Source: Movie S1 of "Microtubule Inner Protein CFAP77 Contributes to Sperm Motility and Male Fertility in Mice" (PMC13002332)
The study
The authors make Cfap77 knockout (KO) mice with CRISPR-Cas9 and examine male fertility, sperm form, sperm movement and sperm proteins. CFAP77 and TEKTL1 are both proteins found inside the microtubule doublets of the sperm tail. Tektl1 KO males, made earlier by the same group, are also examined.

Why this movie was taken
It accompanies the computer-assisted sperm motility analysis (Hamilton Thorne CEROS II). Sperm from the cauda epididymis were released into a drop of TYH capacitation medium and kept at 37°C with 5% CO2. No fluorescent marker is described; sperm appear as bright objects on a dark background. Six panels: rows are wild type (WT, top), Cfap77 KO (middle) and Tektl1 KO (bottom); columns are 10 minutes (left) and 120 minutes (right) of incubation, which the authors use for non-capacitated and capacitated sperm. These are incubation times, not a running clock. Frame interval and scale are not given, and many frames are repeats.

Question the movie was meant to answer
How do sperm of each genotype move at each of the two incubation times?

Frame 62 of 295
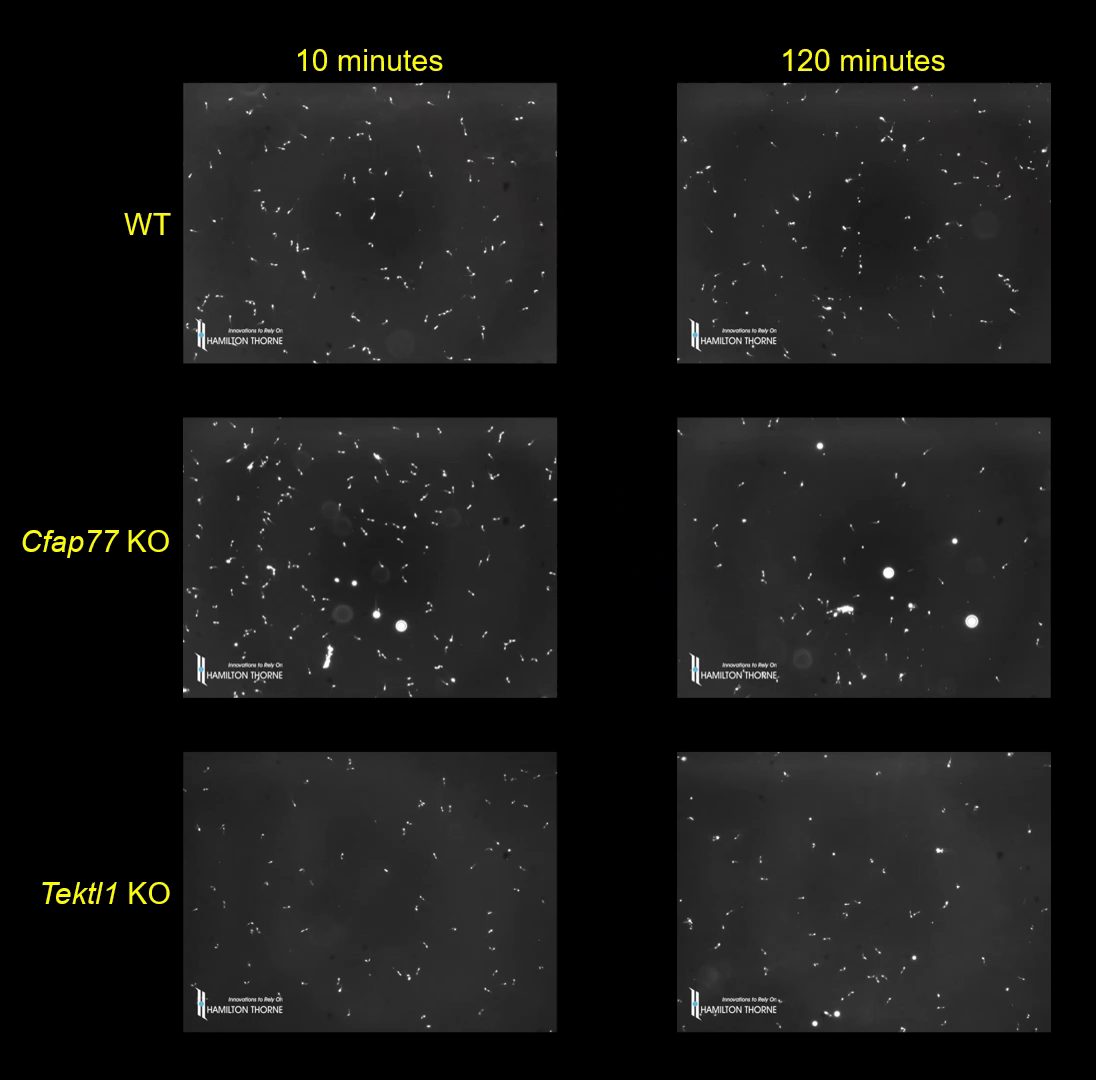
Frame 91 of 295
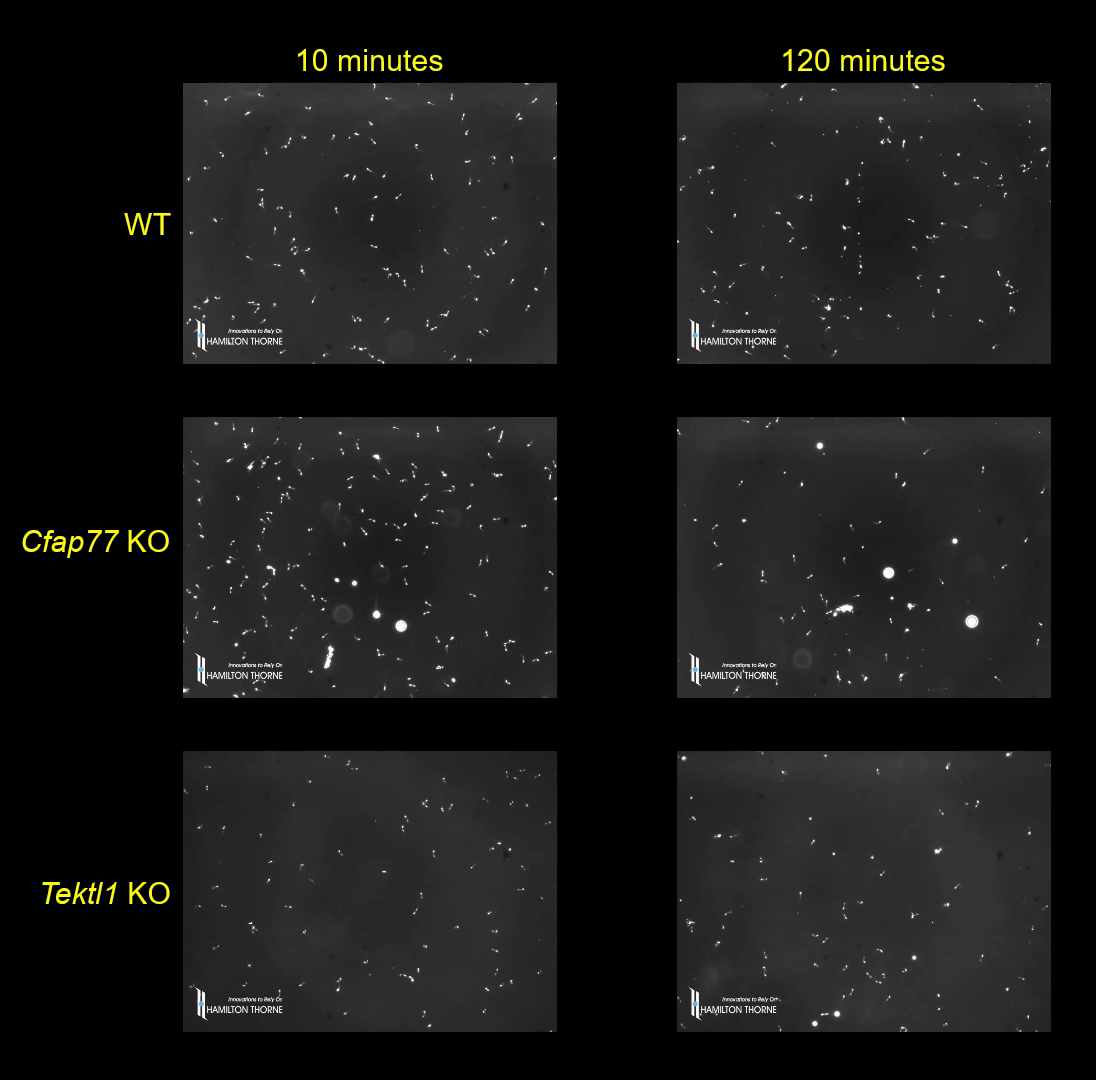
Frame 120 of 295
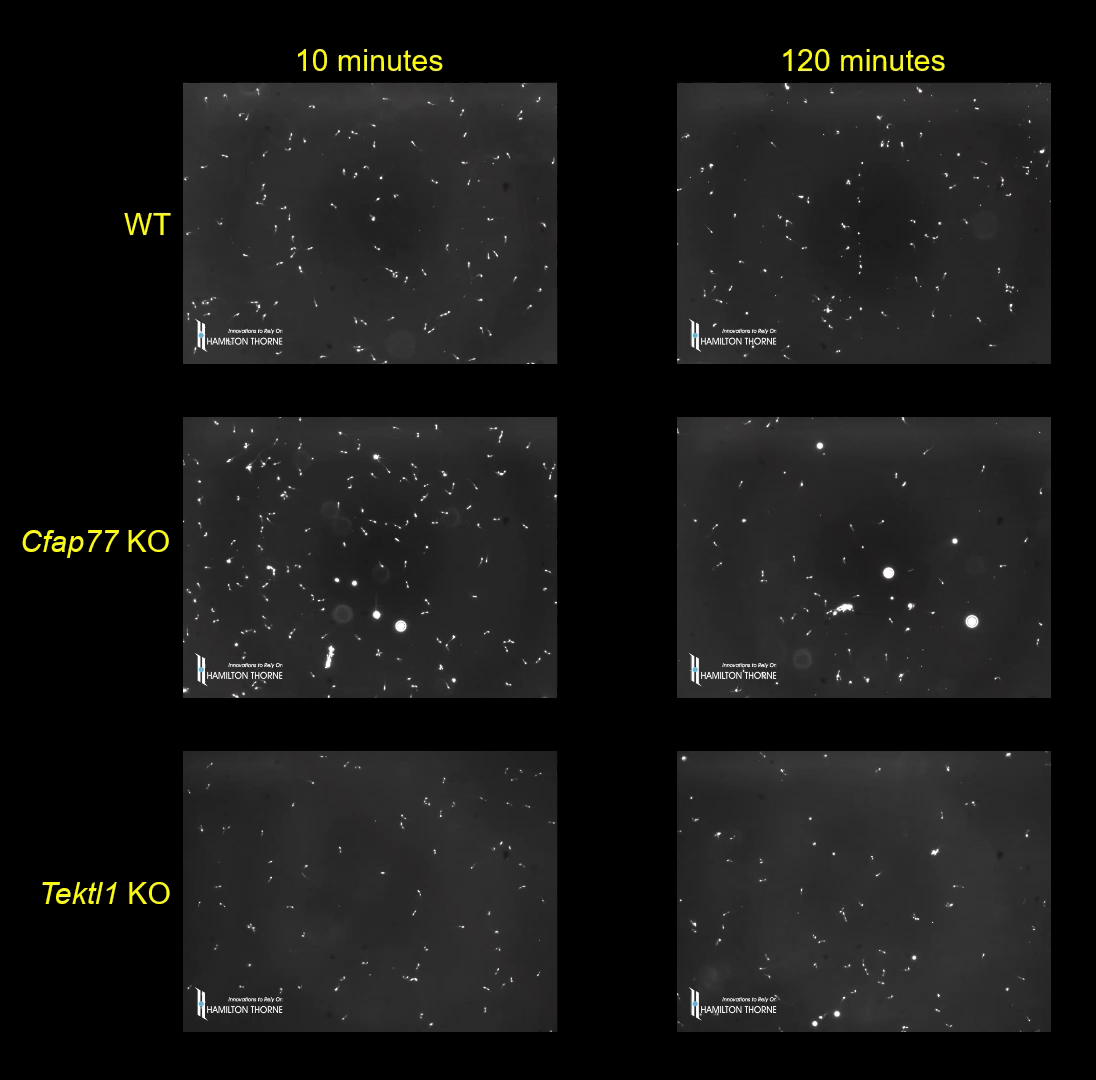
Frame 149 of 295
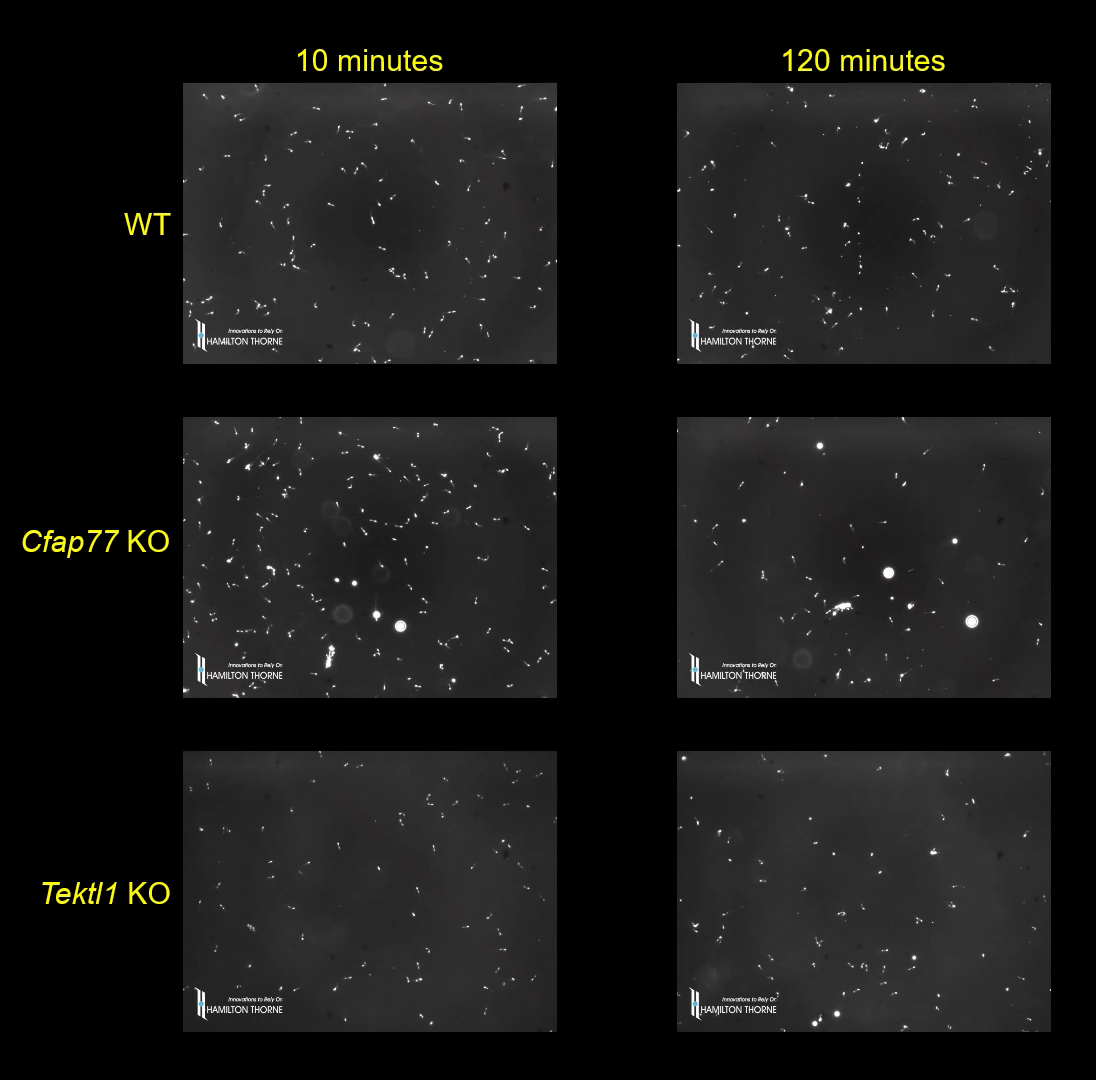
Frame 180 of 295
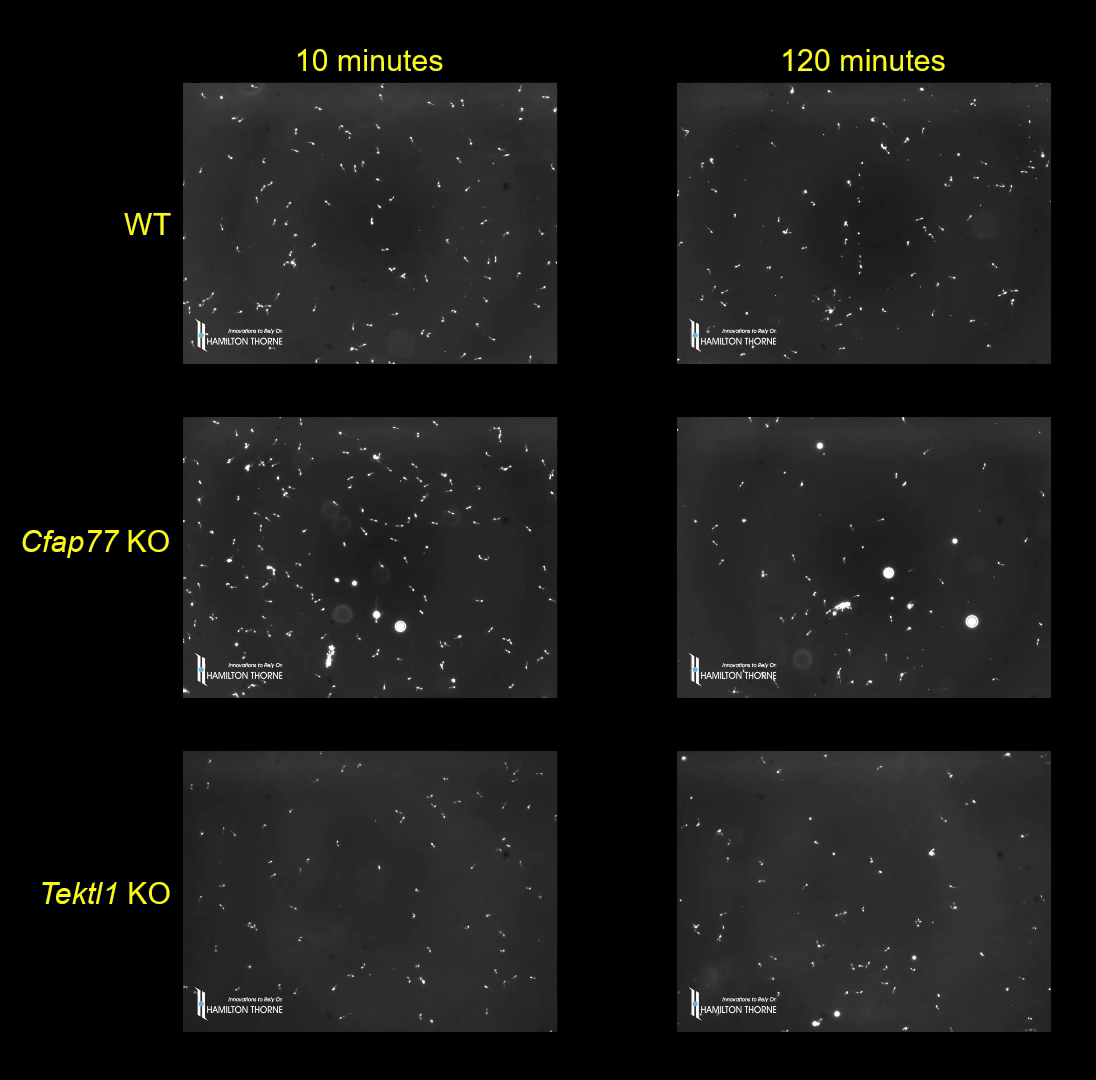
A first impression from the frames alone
Cfap77 KO sperm split into slow swimmers and cells that never move, a stronger defect than in Tektl1 KO. Seen: nearly all WT sperm at 10 minutes travel about three head-and-midpiece lengths. Most Tektl1 KO sperm travel less. Cfap77 KO movers gain about one length, while many neighbours keep their places among fixed round bodies. Known from other work cited in the notes: CFAP77 and TEKTL1 (CCDC105) touch at the outer junction, and CCDC105 is lost without CFAP77. Inference: losing the whole junction complex may weaken the doublet more than losing TEKTL1 alone. The split also suggests a threshold, with some tails still passing on bends and others failing completely, rather than one evenly slower population.

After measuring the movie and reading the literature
Cfap77-less sperm swim worst, without a clean split
In this movie mouse sperm lacking CFAP77 swim more slowly than normal or TEKTL1-lacking sperm and more of them lie still, as the authors already report, but at 10 minutes many are in between, so a clean division into swimmers and non-movers is not shown.

First, what the movie cannot test: viability, adhesion, ATP, doublet structure and replicate males. It shows one field per condition, so the cause of the defect is inferred.

Sperm tails swim by bending doublet microtubules. CFAP77 sits where the second tubule of each doublet joins the first, next to TEKTL1. The first reader saw Cfap77 KO sperm divide into slow swimmers and cells that never move, worse than Tektl1 KO, and proposed a threshold.

I tracked heads through the 45 distinct images. The ranking holds. Median net travel at 10 min is 23.4 px in WT, 15.0 in Tektl1 KO and 4.3 in Cfap77 KO; at 120 min 14.2, 9.8 and 1.7. Movers alone are slowed in the same order. Still sperm-like objects number 15/113 in Cfap77 KO against 1/73 in WT and 1/60 in Tektl1 KO at 10 min, and 18/44 against 8/62 and 1/49 at 120 min.

The clean split does not hold at 10 min. In Cfap77 KO, 41 of 123 tracks creep or wiggle, and 21 of 123 travel as far as most WT. A two-peak test on net travel finds nothing (p=0.89), though it finds the still group in WT at 120 min. Simulations show it would catch a sharp split in 84-100% of runs but a blurred one in only 20-56%. Results against a graded reading: mixture fits prefer two components, and at 120 min still objects stand apart on a log scale. Result against a CFAP77-specific still class: Cfap77 KO at 10 min has the same still share as WT at 120 min (p=1.0).

The source paper already gives the main result: fewer motile sperm and lower speeds in Cfap77 KO (Fig 3B-C), unchanged motile percentage and milder slowing in Tektl1 KO (Fig 4D-E), and that TEKTL1 loss alone cannot explain Cfap77 KO. Progressive/motile ratio falls with incubation (Fig S4). It plots no single-cell speeds.

The likeliest cause, inferred, is variable doublet weakening that grows with incubation: the nearest independent study found open outer junctions in 45% of axonemes, 72% after capacitation, and more S-shaped, O-shaped and shake/silent sperm (PMC12551952). Dead or stuck cells may add to the still class. A head-wobble difference at 10 min weakens when speed is matched and is absent between the mutants at 120 min. This is an ordinary, already reported result; the threshold idea is unproven.

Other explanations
1) Threshold: some tails pass on bends, others fail. For: excess at zero, two-component mixtures at both times, two log-step groups at 120 min, blurred split not excluded. Against: 41/123 intermediates at 10 min, dip p=0.89-0.99; WT at 120 min also has a still group (19/73 objects, 8/62 sperm-like). About 25%.

2) Dead or stuck sperm. For: round bodies, clumps and crowding in Cfap77 panels; still cells in WT at 120 min. No viability assay: a search of the paper text for viability, propidium and ATP found only the copyright word 'distribution'. Against: it would not slow free movers; motile percentage falls over three males (Fig 3B). About 50% that it contributes to the still class; under 10% as the whole effect.

3) Debris or field choice. For: 10 of 25 still Cfap77 objects at 10 min fail the shape filter; one field each. Against: difference survives the filter and matches the paper's means. Under 5% as the whole effect.

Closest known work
PMC13002332 (opened): the source; same sperm, same ranking. Left over: the per-cell spread.
PMC12551952 (opened, passages): nearest independent paper. Same: Cfap77 KO sperm have lower progressive motility, with more S-shaped, O-shaped and shake/silent cells, so mixed motion within one knockout is known; open B-tubules 45%, 72% after capacitation; CFAP77-CCDC105-TEX43 density lost. Differs: infertile, other strain (per source paper); no Tektl1 KO comparison in the passages read.
PMC10105768 (search result only): Tetrahymena doublets and outer junction proteins.
Left as new: only the single-cell speed distribution and a weak head-wobble lead.

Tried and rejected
Sharp two-class split of Cfap77 KO at 10 min: not found by a test with 84-100% simulated power for it; blurred split not excluded. All still objects counted as sperm: rejected, many are round bodies or dots. Repeated frames as cause of stillness: rejected, all panels update together. Detection settings: four agree. Wobble halved in better swimmers (0.57 vs 0.95): shrinks to 0.66 vs 0.94 at matched speed and disappears against Tektl1 at 120 min. Absolute um/s: not given, scale and interval unstated.

